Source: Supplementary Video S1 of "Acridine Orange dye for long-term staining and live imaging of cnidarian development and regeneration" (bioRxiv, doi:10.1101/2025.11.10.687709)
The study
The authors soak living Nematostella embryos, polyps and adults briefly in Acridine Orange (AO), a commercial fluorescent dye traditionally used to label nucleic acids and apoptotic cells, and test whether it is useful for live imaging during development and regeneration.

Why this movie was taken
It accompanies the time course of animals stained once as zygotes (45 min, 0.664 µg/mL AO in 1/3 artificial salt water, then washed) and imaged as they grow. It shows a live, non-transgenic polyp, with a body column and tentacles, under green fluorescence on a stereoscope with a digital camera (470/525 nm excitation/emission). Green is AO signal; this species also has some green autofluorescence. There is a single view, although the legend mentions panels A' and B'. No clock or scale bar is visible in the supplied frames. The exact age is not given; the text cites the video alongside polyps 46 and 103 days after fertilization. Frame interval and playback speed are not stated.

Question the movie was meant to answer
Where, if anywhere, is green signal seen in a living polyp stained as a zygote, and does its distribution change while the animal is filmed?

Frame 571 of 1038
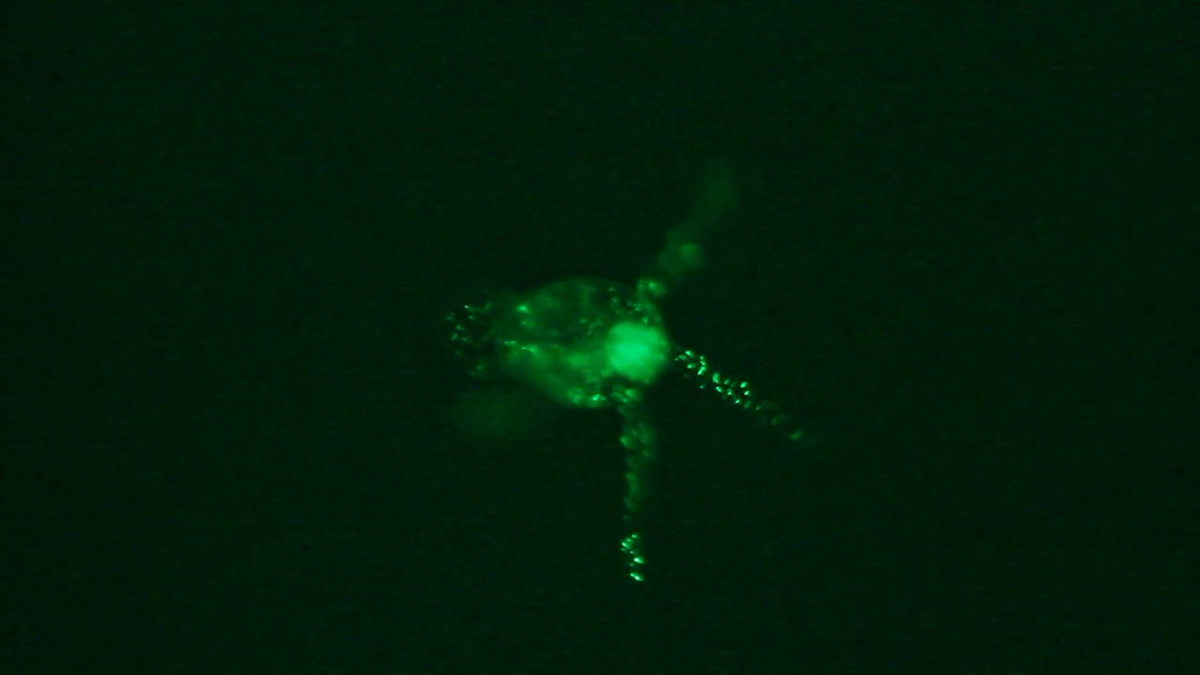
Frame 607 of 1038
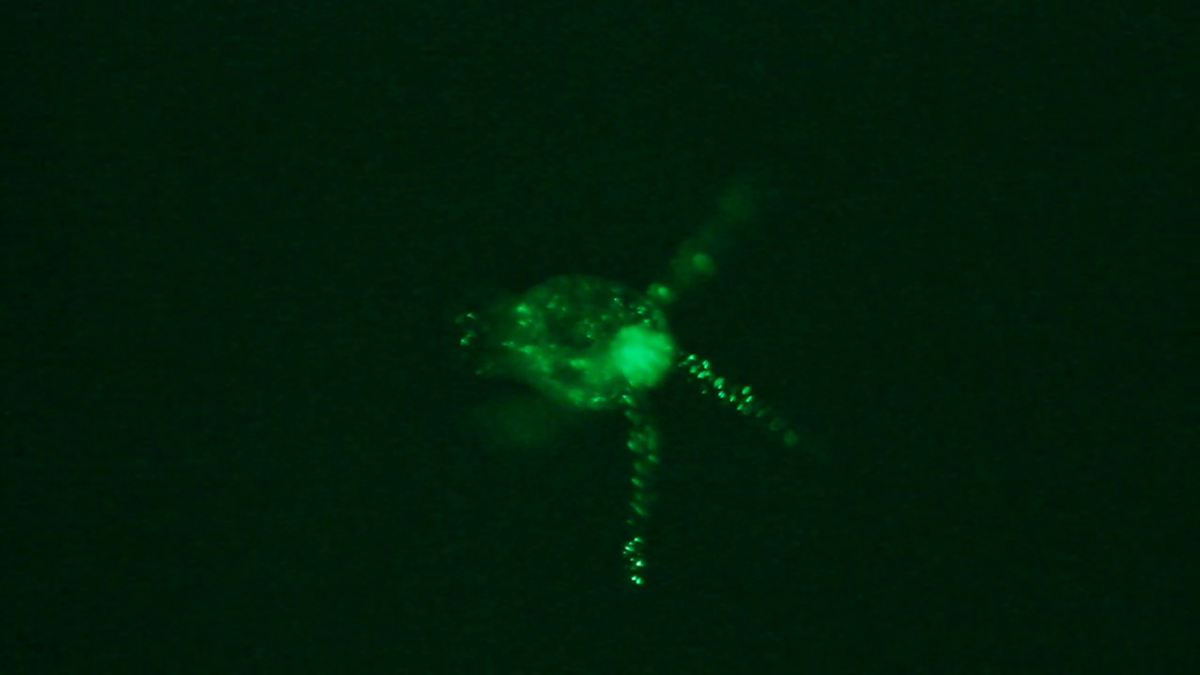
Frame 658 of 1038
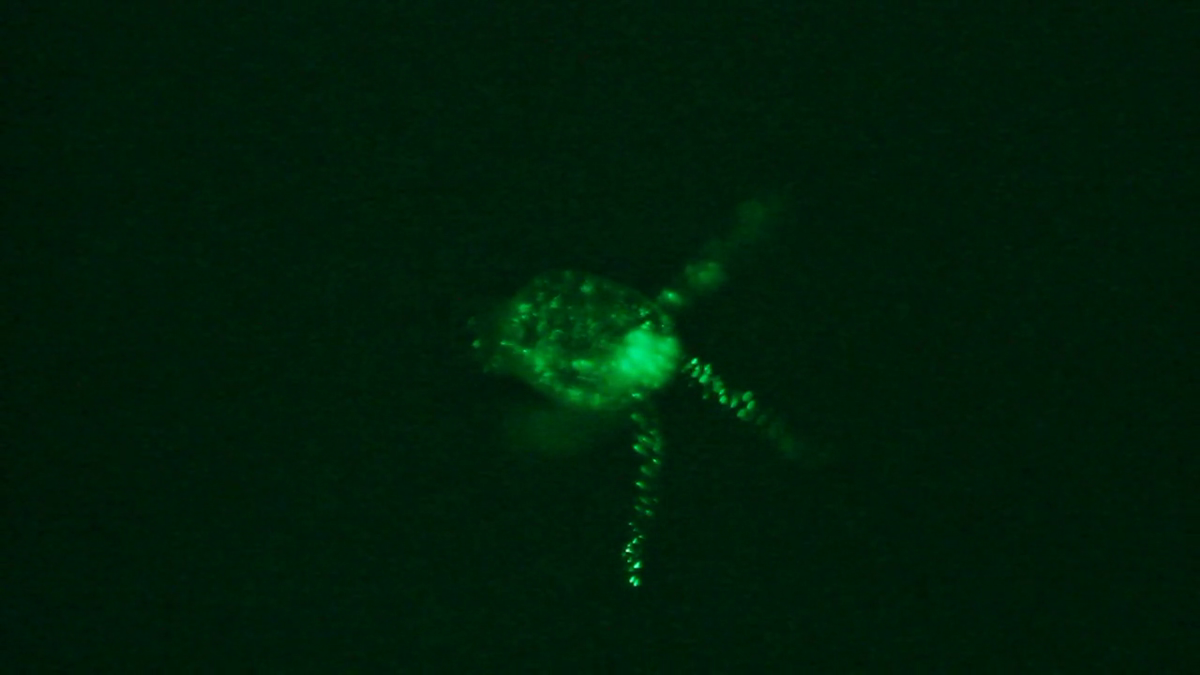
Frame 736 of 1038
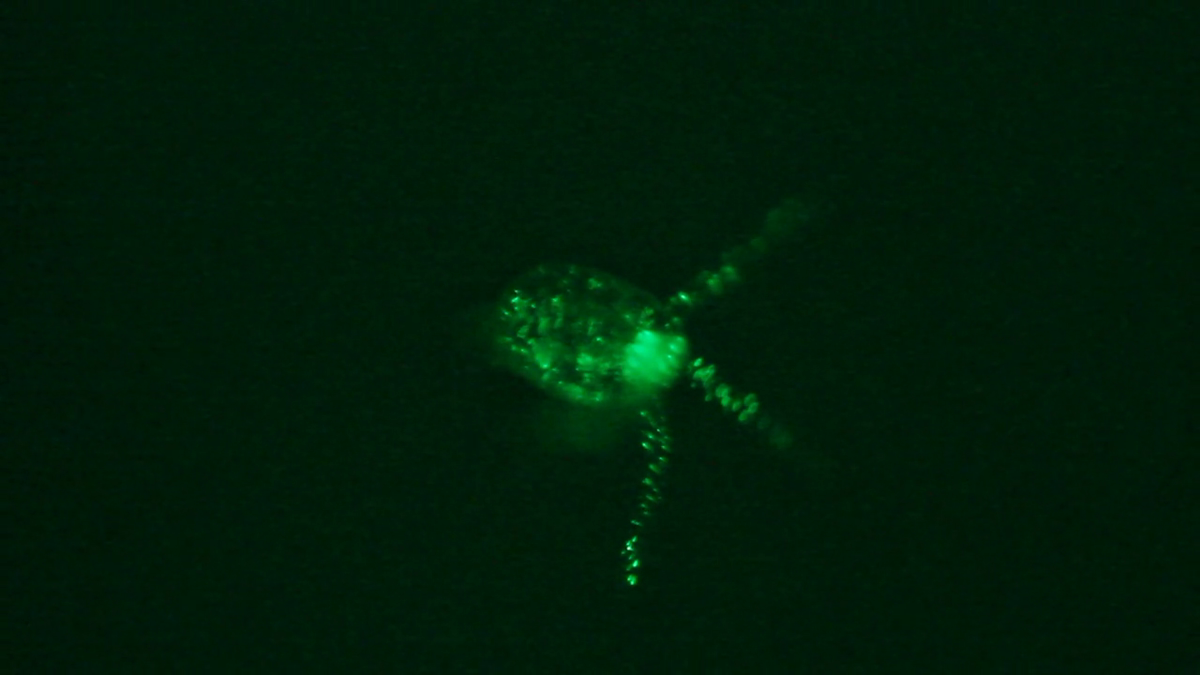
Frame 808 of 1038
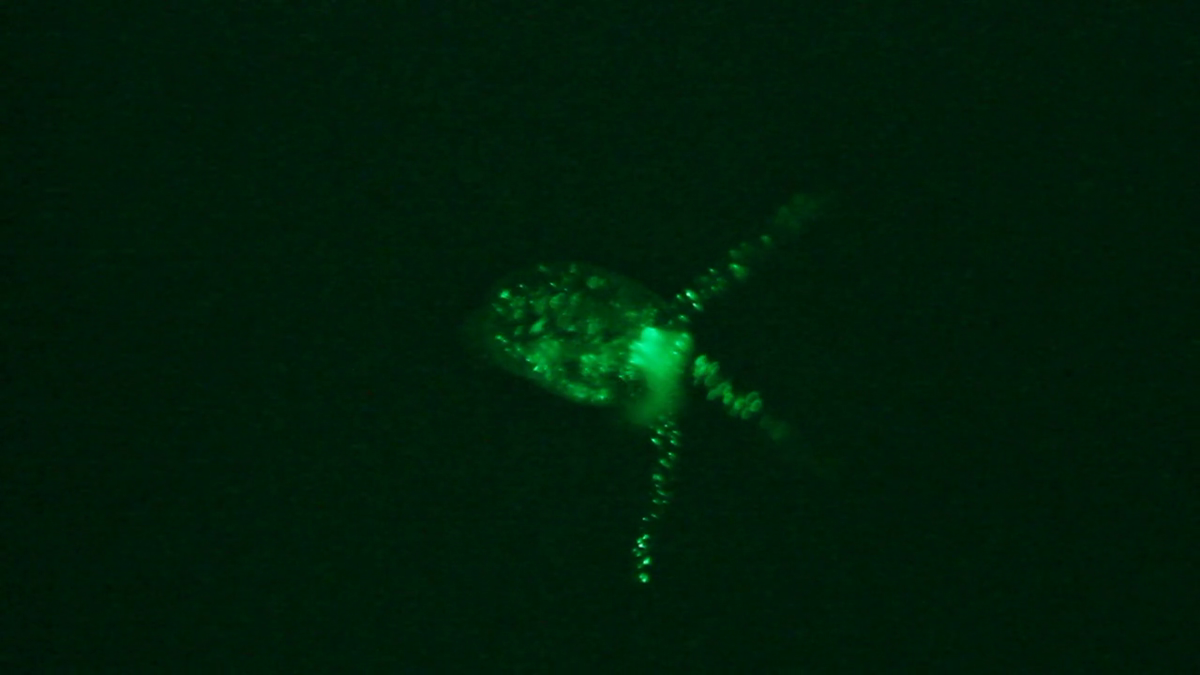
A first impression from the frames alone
Labelled bodies move toward the tip and toward the base of one tentacle at the same time, past fixed neighbours. Seen: as tracked in the notes, some bodies cross the sparse stretch toward the base while another heads toward the tip, and the terminal cluster and proximal points keep their order. Around frames 571-607 one body also moved outward while another was lost at the base. Inference: squeezing a single blind-ended lumen should push its contents one way at a time, so simple pumping or wall stretch fits poorly. Either cilia drive counter-currents on opposite sides of the lumen, or labelled cells crawl independently along the lining. These would be, respectively, a partitioned circulation in a very narrow tube or a motile cell population that can be followed by its dye. The background explains neither.

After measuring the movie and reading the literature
Glowing bodies move both ways inside anemone tentacles
In one dye-labelled young sea anemone, small glowing bodies travel along two tentacles past fixed spots, usually one way but at times toward tip and base at once; loose material stirred by hair-like cilia inside the hollow tentacle is the likeliest, untested, cause.

What cannot be tested comes first. The file has no tracer, membrane marker, cilia block, clock or scale, so the cause of the movement and its position in the lumen are inferred. One animal was filmed; two of its three visible tentacles could be tracked.

The tentacles hold two kinds of green bodies. Most are fixed to the wall and keep their order as the tentacle sways. Others travel along the tube: a kymograph shows parallel wall lines crossed by thin sloping ones.

The reader's observation holds. During frames 721-741, after subtracting wall movement, two bodies went baseward by 5.6 and 4.9 px while one between them went tipward by 11.9 px, or by 3.8 px counting only the frames after it separates from a fixed neighbour. Wall points scattered by 0.26 px. Focus, stretch and tracking noise do not explain this.

It is, however, the exception. Opposite motion appeared in 4 of 26 time bins in the lower tentacle, two of them marginal, and in 7 of 31 in the upper one. Most other bins were one-way: baseward only in 14 below, tipward only in 15 above.

The reader's inference is partly supported. A squeeze between two bodies can drive them apart, so opposite motion at different levels does not alone exclude local pumping. The better evidence is one pair passing at the same level in the upper tentacle, around frames 205-253; the lower tentacle offers none. Stirring by cilia is favoured because two bodies followed nearly the same path about 100 frames apart and because this is known biology. Against a neat partition, lateral positions of the two directions overlap, neighbouring bodies show no clear coherence, and individuals seem to turn round. Swimming cells therefore remain possible. Crawling is unlikely if the movie is in real time, but I cannot give a trustworthy speed: two figures apparently of one animal carry bars implying lengths that differ about fourfold.

The source paper mentions 'motile cells in the body column', citing this video, but not traffic in tentacles. In the same species, Babonis 2016 describes largely unicellular material circulating in small polyps, with a video of it in the tentacle lumen. Black corals show bidirectional movement inside tentacles, attributed to cilia. What is left as new is a count of two-way movement of AO-positive bodies in Nematostella tentacles. It is real, measurable and probably ordinary. Inert beads in the gut with cilia arrest would separate flow from swimming.

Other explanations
1. Self-propelled ciliated cells or clumps, including nematosomes, 18%. For: individual reversals; no clean lanes; no pair coherence. Nematosomes have motile cilia. Against: shared path of 18 and 55. Nematosomes appear near maturity and this polyp looks young, but its age is unknown.
2. Local squeezing or pumping of the lumen, 7%. For: motion is mostly one-way in each tentacle, and a pinch between two bodies can push them apart, so opposite motion at different levels does not by itself exclude it. Radial wall change was not measured. Against: the one pair passing at the same level.
3. Crawling along the lining, 6%. Against: too fast if real time (median 0.19-0.26 px/frame), but neither frame rate nor scale is given. Focus lost and regained within tens of frames hints at real time.
4. Carriage on the outer surface, 6%. Bodies stay within the outline; depth is unresolved.
5. Focus, rotation or sequential brightening, 1%: wall residuals at most 0.75 px against mostly 4-13 px displacements, continuous tracks.

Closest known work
PMC4877951 (Babonis 2016; opened, passages), nearest in this species: largely unicellular material circulates in small polyps; videos of small cellular material moving through the tentacle lumen of immature and adult polyps. Differs: no AO; opposite directions not stated in passages read; videos not viewed.
PMC13319206 (black corals 2026; opened), nearest in phenomenon: bidirectional particle movement inside hexacoral tentacles, attributed to cilia. Differs: other species, algal tracer.
PMC13111671 (cnidarian surface currents 2026; opened, passages): internal ciliated flow in octocorals and hydroids; no tentacle counter-traffic in passages read.
PMC8350327 (hexacoral phagocytes; not opened): possible identity of free cells only.
Left as new: counted two-way movement of AO-positive bodies in Nematostella tentacles, one animal.

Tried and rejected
Straight-line kymographs of upper and right tentacles missed or were swamped by the pharynx; replaced by projections. Half-tube kymographs and lateral-offset plots sought separate lanes: none clean. Pair-coherence test: no support for a coherent stream. Spot size by 2D Gaussian: mobile about 2.1-3.5 x 4.1-6.3 px, wall 2.5-5.2 x 4.2-7.7 px; blur-limited and scale unreliable, so cell versus clump undecided. Linking fails where a mobile body overlaps a fixed spot (723-729), so a conservative window was added. Late lower-tentacle frames (861 on) were seen only in a kymograph, not tracked.

